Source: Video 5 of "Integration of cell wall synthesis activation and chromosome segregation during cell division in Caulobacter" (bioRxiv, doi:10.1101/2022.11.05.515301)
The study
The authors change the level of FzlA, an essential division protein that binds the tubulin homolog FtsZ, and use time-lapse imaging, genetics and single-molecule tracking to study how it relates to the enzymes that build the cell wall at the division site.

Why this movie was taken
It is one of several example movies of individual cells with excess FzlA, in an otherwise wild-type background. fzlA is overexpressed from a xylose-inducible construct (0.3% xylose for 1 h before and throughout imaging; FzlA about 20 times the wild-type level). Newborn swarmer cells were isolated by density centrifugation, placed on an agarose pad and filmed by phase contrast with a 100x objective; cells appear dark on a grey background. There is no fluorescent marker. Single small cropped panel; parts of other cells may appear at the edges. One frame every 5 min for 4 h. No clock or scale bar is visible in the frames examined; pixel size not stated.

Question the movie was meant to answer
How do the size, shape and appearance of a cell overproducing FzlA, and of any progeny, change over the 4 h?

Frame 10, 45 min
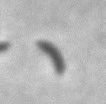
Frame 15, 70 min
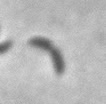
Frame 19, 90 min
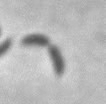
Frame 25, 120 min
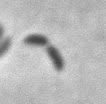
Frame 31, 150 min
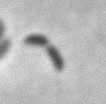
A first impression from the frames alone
Both daughters shrink, darken and stop growing together, within about one or two frames. Seen: the whole cell is still lengthening up to about 85-90 min. Between 95 and 100 min both halves become shorter and denser, and neither grows again up to 240 min. Established: sealed daughters have separate cytoplasms, so independent failures should rarely fall in the same five minutes. Inference: the trigger was probably shared. It could be a cytoplasm not yet sealed, a shared periplasm or outer membrane, or a septal wall failure that opens both new poles at once, with loss of turgor or energy. In companion FzlA-overproducing cells only one daughter may fail, so whether one or two are lost could depend on whether the breach comes before or after compartments seal.

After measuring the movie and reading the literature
Sister bacteria shrink together, then fates diverge
In all three example movies of bacteria overloaded with the division protein FzlA that fail at division (3 of 3 cells, 6 of 6 daughters), both sister cells suddenly shrink and darken within the same 5-10 minutes, including in the two movies described as losing only one sister.

What could not be tested comes first: no movie carries a probe for turgor, permeability, DNA or sealing, and no overproducer division that succeeds is supplied. Cause and generality are therefore open.

The first reader saw both halves of a FzlA-overproducing Caulobacter cell shrink, darken and stop together. That is correct. Each half grew by about 0.7% per minute until 90 min. Between 90 and 100 min the left half lost 10% and the right 12% of its area, both became 15% darker, and neither grew again. Background and halo did not change, and a neighbour kept enlarging. Darkness steps stand 6-10 robust SD above frame noise.

The reader supposed that in companion cells only one daughter fails. In fact both sisters shrink and darken in the same five-minute interval in Video 6 (140 min) and Video 7 (110 min) too: 3 of 3 cells, 6 of 6 daughters. One sister in each is hit about half as hard; the weakest darkness step, in Video 7, is only 3.0 SD, though its area step is 6.0 SD. The change runs along the whole body of the less affected sister, so it is not local to the neck. In Video 6 that sister pauses 10-15 min, lightens and regrows at its former rate. In Video 7 the small sister fades 35-40 min later, and its sibling nearly stops growing, although the movie is labelled as one daughter lysing. One control division shows no such step.

The best reading is one shared event near the end of constriction. Loss of water and small solutes is inferred: integrated contrast falls 2-3% in five daughters, far less than area, but 6% in the daughter that later lyses, so some matter may leave there. The size resembles the 7% shortening of E. coli under hyperosmotic shock. Whether the breach precedes sealing cannot be told; unequal losses in two cells argue against one open pool. The delay after the neck reaches its optical floor does not order the fates, so the reader's sealing rule is unsupported. Severity of the hit or recovery may decide; these cannot be separated.

The paper reports the halt and lysis classes and shows these cells in Fig. 6A, but the passages and figures examined (Figs 1, 6, 9) do not mention shrinkage, simultaneity or the survivor's response. Fig. 6B bar widths give about twice the double losses expected from independent daughters, which variable severity could also explain. The nearest independent paper opened (PMC4211646) reports growth arrest after premature division, without sister timing.

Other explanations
1. Breach while the cytoplasm is still shared (about 30%). For: simultaneity, near-equal loss in Video 5. Against: unequal losses in Videos 6 and 7, unless resealing is unequal. 
2. Breach after inner-membrane sealing, through shared periplasm/outer membrane or opening both new poles (about 40%). Fits unequal losses and separate fates; sealing not seen, so 1 and 2 cannot be separated here. 
3. The first reader's rule that one versus two lost daughters depends on breach before or after sealing: not supported. Both sisters respond in 3 of 3, and neck floor to step is about 10-15, 5 and 25 min in Videos 5, 6, 7, so the other two movies lie on both sides of the double-loss movie. With n = 3 and neck darkness only a proxy for sealing, it is not excluded. 
4. DNA cut or trapped at the septum, the paper's partial explanation of toxicity. Could stop growth in both sisters, but does not readily explain a 6-13% area loss within 5-10 min; could lie upstream (about 15% as sole cause). No DNA marker here. 
5. Independent failures coinciding: <3%. 
6. Focus, illumination or pad-wide osmotic change: <5%. A neighbour (Video 5) and debris (Video 7) do not step; Video 6 has no such reference object. 
7. Normal mechanics of separation: about 8%. Video 1 shows no comparable step (largest darkness rise +2.5%, smallest area step -0.3%, 120-205 min), but that is 1 control division and no successful overproducer division.

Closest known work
Nearest: the source preprint (opened): same cells and growth-halt classes. Left as new: the volume and darkness step, its same-interval timing in both sisters, and the response of the sister not counted as lost. 
PMC4211646, Modell 2014 (passages opened), nearest independent paper: Caulobacter lacking SidA and DidA, or with ftsW(A246T), divide early under mitomycin and more cells stop growing after division. Same outcome class; the passages seen report counts, with no sister-by-sister timing or volume step. 
PMC5607218, FtsEX in Caulobacter (passages opened): very thin inner-membrane links are rarely caught; context for sealing, no collapse. 
PMC3869158 (passages opened): leaking E. coli can lose GFP yet stay phase dark, and resealing is proposed to decide fate. Similar physical idea, but osmotic downshock and no sister pairs. 
PMC8372035 (passages opened): hyperosmotic shrinkage of about 7% with recovery, beta-lactam bulging and lysis; not division failure. 
PMC5760450 (search abstract only): FzlA and constriction rate. 
PMC6760813 (search abstract only): S. aureus clpX, premature daughter separation before septum completion. 
The journal version of the source and Lariviere 2019 were not found in searches, so prior reporting there is not excluded.

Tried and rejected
First integrated-contrast column in a check was faulty (identical values for both halves); discarded and redone in a check. Late Video 6 (from 225 min), Video 7 at 240 min and Video 1 from 210 min have mis-split halves and were left out. Pixel area is threshold-based, so tip retraction (difference images) and darkness along the body served as separate checks. Rejected: focus or lighting change, pad-wide shock, local neck effect, ordering of fates by neck-to-step delay. Not claimed: a sub-5-min lead of the left daughter in Video 5 (possible frame blending); that the large daughter in Video 7 is dead (it enlarges by about 0.1 %/min after 175 min while paling, with flat integrated contrast); that recovery rather than size of hit decides fate.

